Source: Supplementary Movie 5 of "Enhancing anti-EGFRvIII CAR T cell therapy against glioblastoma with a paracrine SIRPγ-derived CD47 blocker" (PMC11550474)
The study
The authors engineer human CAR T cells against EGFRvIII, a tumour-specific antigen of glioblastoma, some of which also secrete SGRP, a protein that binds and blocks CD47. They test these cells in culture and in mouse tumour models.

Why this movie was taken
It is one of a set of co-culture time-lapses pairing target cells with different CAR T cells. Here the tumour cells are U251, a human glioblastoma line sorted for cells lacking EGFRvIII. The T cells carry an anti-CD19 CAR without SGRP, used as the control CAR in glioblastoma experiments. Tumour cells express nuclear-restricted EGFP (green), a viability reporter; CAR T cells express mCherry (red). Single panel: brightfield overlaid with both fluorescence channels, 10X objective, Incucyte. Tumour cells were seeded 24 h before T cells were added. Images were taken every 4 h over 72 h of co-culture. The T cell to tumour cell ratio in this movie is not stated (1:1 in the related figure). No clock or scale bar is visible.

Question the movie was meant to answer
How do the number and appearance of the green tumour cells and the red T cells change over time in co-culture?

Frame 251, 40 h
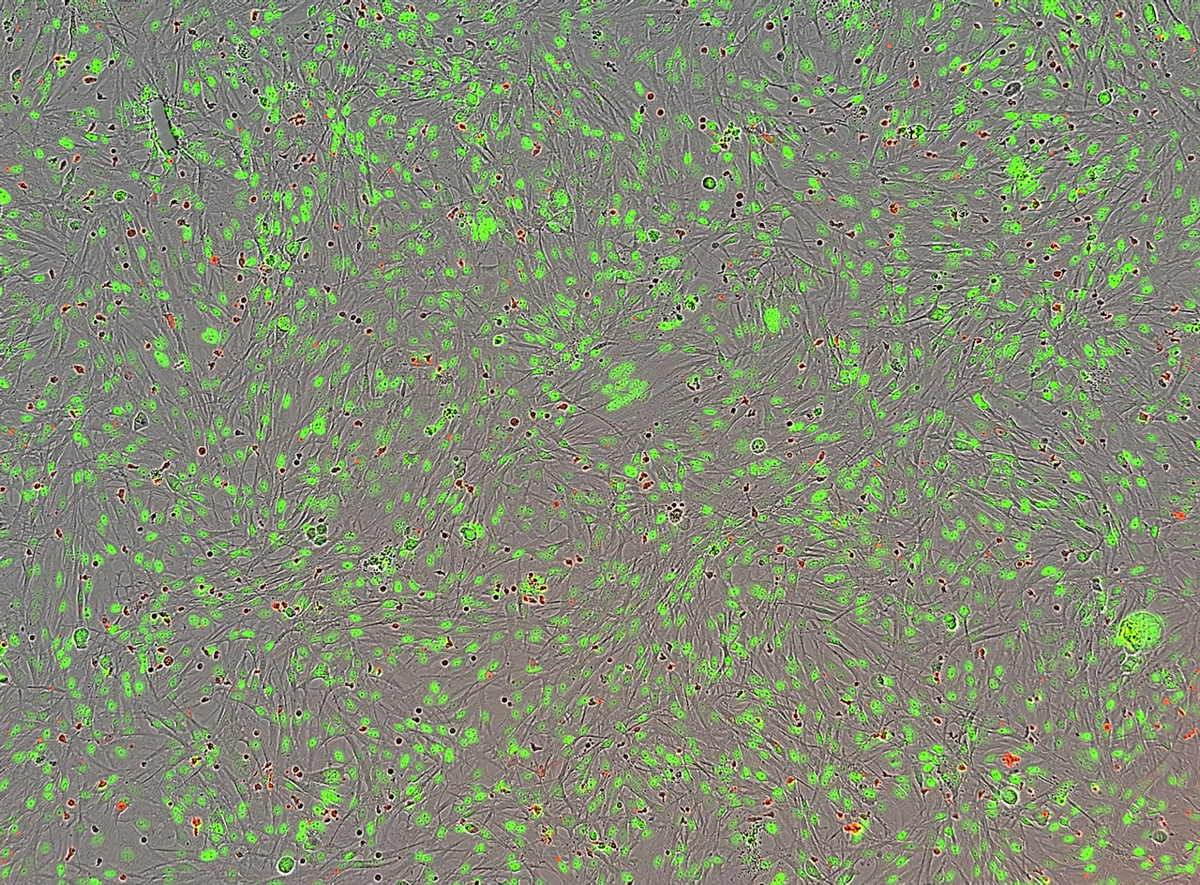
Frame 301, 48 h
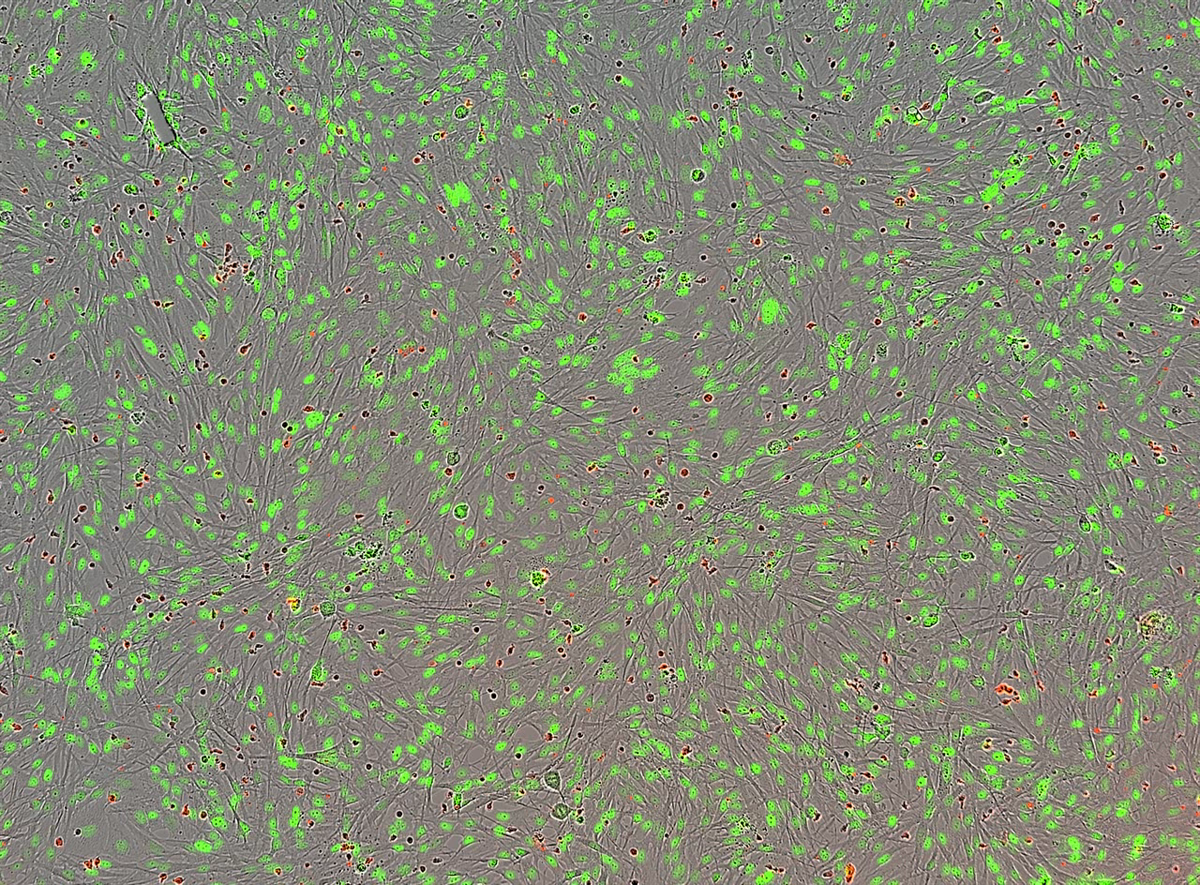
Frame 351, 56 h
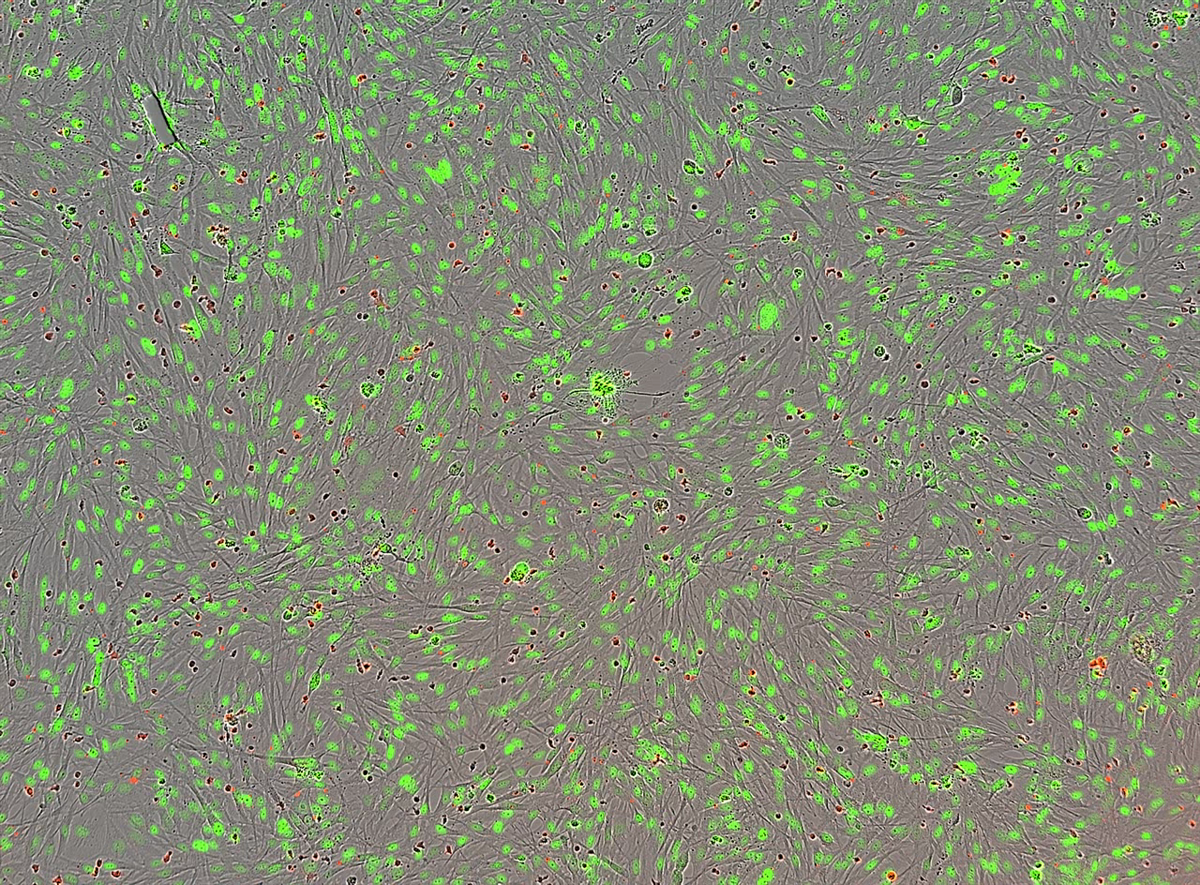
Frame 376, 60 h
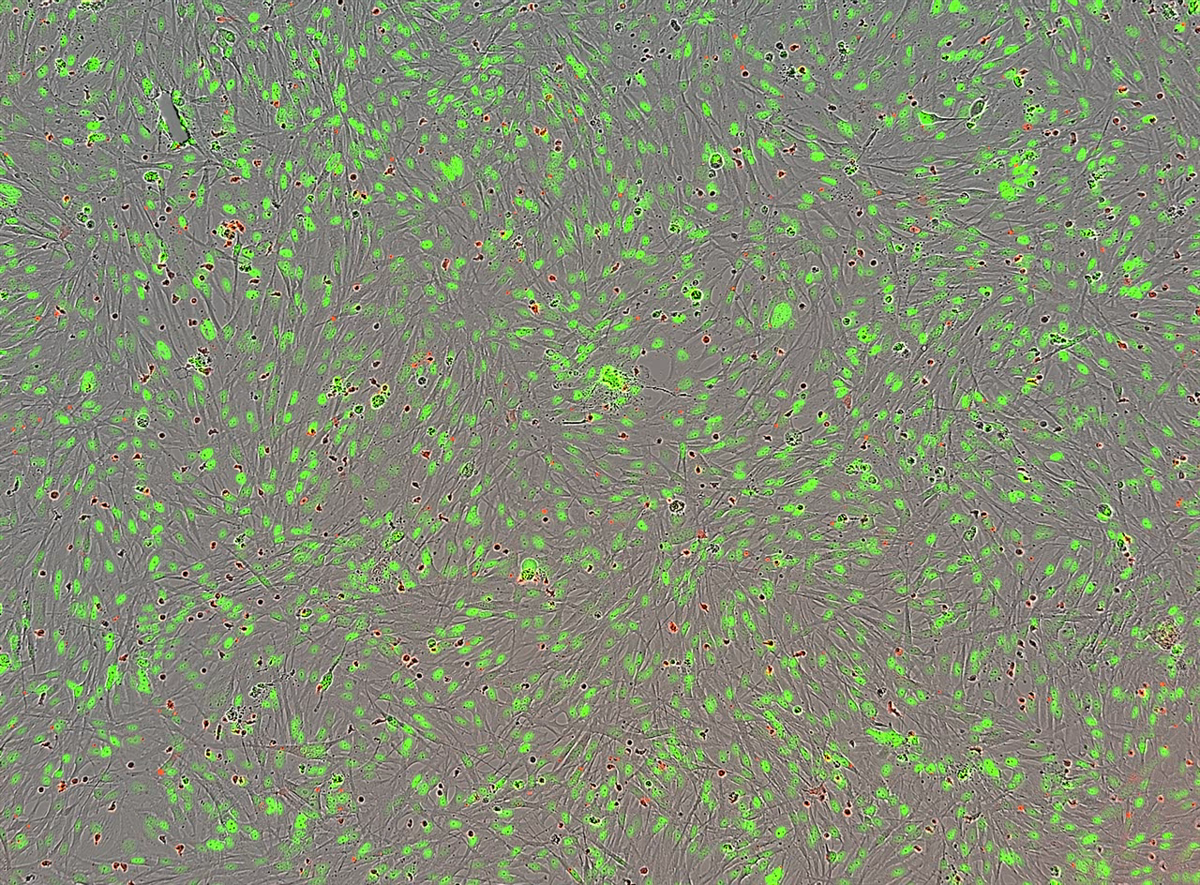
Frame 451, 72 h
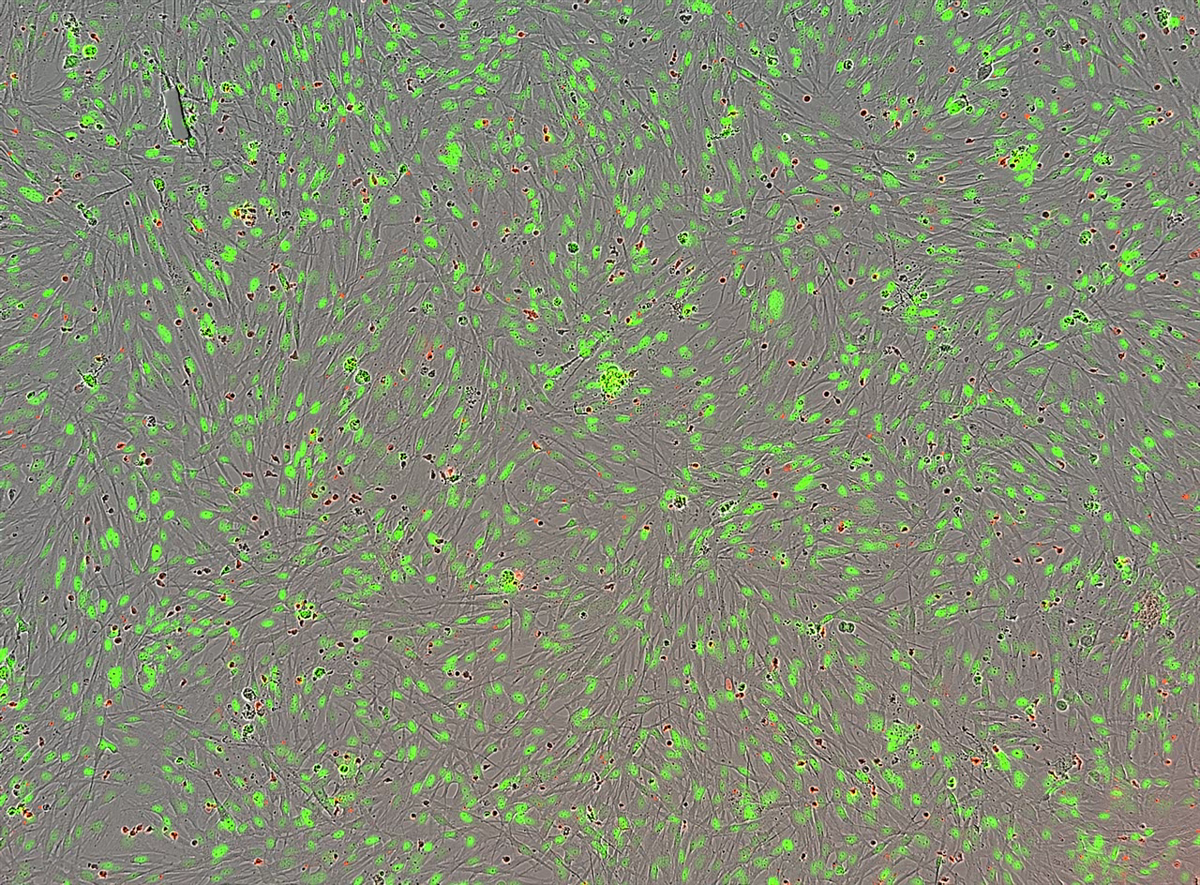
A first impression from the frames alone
Two giants die with opposite EGFP behaviour, so the viability reporter can lag death by many hours. Seen: the right-hand giant loses most EGFP within about 4 h of its last bright frame and leaves a mottled remnant. The flat giant collapses and blebs by 56 h yet keeps bright clumped EGFP to 72 h, at least 16 h. Inference: early membrane rupture in one, and apoptosis-like condensation with retained protein in the other, would fit. If ordinary cells behave like the second, EGFP-based killing curves undercount recent deaths.

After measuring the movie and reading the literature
Collapsed tumour cells can stay green for hours
Two giant tumour cells that seem to lose and keep their green viability label in opposite ways both stayed green for at least 16 hours after first collapsing, so the label may report death late, although no dye was there to prove when they died.

The test that would settle this, a caspase or membrane-dye signal timed against loss of green, cannot be run on these files. When each cell died is therefore inferred throughout.

The study treats a green nucleus as a living tumour cell. The first reader saw two giants break that rule in opposite ways. Both descriptions hold. The right-hand giant is bright at 40 h (disc mean 88), falls to 30 at 44 h and reaches background at 48 h, with the field steady. The flat giant is spread until 52 h, a blebbed clump at 56 h, and green to 72 h.

The contrast is weaker than it looks. The right giant was round at 16-20 h, a spiky blebbed mass at 24 h, and a swollen green balloon from 28 to 40 h before it leaked. Counted from its first collapsed frame it too stayed green for 16 h, exactly as long as the flat giant can be followed. One shared course cut off at different points fits both (about 50%), but the whole course was seen in only one of three giants followed. Two measurements count against it. Display green rose after collapse in both giants, which a living cell would explain better than a dead one, unless clamping and flattening are to blame. And a giant in Movie 8 lost its green within 4-8 h of rounding, leaving a flat body behind. A failed mitosis with the balloon still alive is the main rival (about 25%).

Do ordinary cells behave like this? In on-target Movie 3 an isolated cell was spread at 44 h, blebbed at 48 h and surrounded by debris by 56 h, yet its remnant stayed green to 68 h, at about half its former summed signal. A blebbed rosette stayed green for at least 12 h. These are two hand-picked examples; they show that lag can happen, not how common it is. At 40-72 h, 95-100% of the remaining green area in Movies 3 and 6 lies on rough objects, but that score follows focus and cannot separate corpses from live clumped cells. The size of any undercount in killing curves is unmeasured.

The paper plots only green area or counts (Fig. 2, Supplementary Fig. 2), and no discussion of lag was found. Elsewhere it is known: fluorescent debris can last days, with an EGFP half-life near 20.7 h in dead neurons, and GFP is similar in live and apoptotic A549 cells. What remains new is the example.

A caution on files: Movie 7 matches Movie 5 in 8 of 8 frames compared, and Movie 6 loses green where the paper reports no killing, so the CAR in this movie is uncertain.

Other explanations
1) The right giant's 24 h frame is a live cell re-attaching after a failed mitosis; it lives until 40-44 h and then death and EGFP loss nearly coincide, about 25%. For: rounding at 16-20 h with diffuse green; display green nearly doubles from 24 to 36 h. Against: blebbed debris at 24 h; a smooth balloon without separate nuclei or spread lamella.
2) Two genuinely different deaths, early lysis and apoptosis (first reader), about 12%. For: only one balloons and leaks within the movie. Against: that one blebbed first and held EGFP 16 h.
3) The flat giant is contracted but alive, about 10%. For: green does not fall. Against: broken processes, debris, no respreading in 16 h.
4) Focus, drift, clamp or codec artefact, about 3%: neighbours and field mean are steady.
5) For the wider undercount claim: green clumps in Movies 3 and 6 are partly live cells gathered by T cells. Not excluded; some clumps in Movie 3 extend live-looking processes.

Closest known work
PMC8421388 (opened by keyword), nearest: fluorescent debris often persists for days after first morphological signs of death; EGFP half-life about 20.7 h in dead neurons; loss of a fluorescent protein is not an acute death marker. What is left as new: examples in glioblastoma cells with a nuclear EGFP reporter in a CAR T assay, including giant multinucleate cells. The principle is not new.
PMC6100089 (opened by keyword): A549, GFP not significantly different between live and apoptotic populations, lost through membrane perforation; no single-cell time course.
PMC10614354 (opened by keyword): polyploid multinucleate NIH/3T3-derived cells round up and die; no reporter timing.
PMC8720079 (opened, my keywords matched nothing; abstract opening): GSDME in secondary necrosis, a possible mechanism only.
PMC9865596 (not opened): giant cells in irradiated U-87, LN-229 and U-251.

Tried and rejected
First texture share of green followed focus. The reworked score put 95-100% (texture) or 92-98% (neighbourhood) of green area in Movies 3 and 6 at 40, 56, 64 and 72 h on rough objects, against 22-26% and 11-16% at 0 h; but non-killing Movie 1 gives 7-21% texture in 5 of 6 frames and 42% at 72 h (neighbourhood 71%), so it is not specific for corpses.
Movie 5 speckled round cell: weak green, no visible start of death, no lag. Movie 8 mottled clump, green about 20-72 h: may contain a live cell, not counted.
Movie 8 giant: multinucleate at 40 h, round at 44 h, green 65, 15, 6 at 44, 48, 52 h while a flat granular body stays; a dead ghost or a live cell without label.
Not possible here: caspase or dye timing. Not done: an unbiased sample of ordinary-cell lags. Identity across 4 h gaps is inferred.

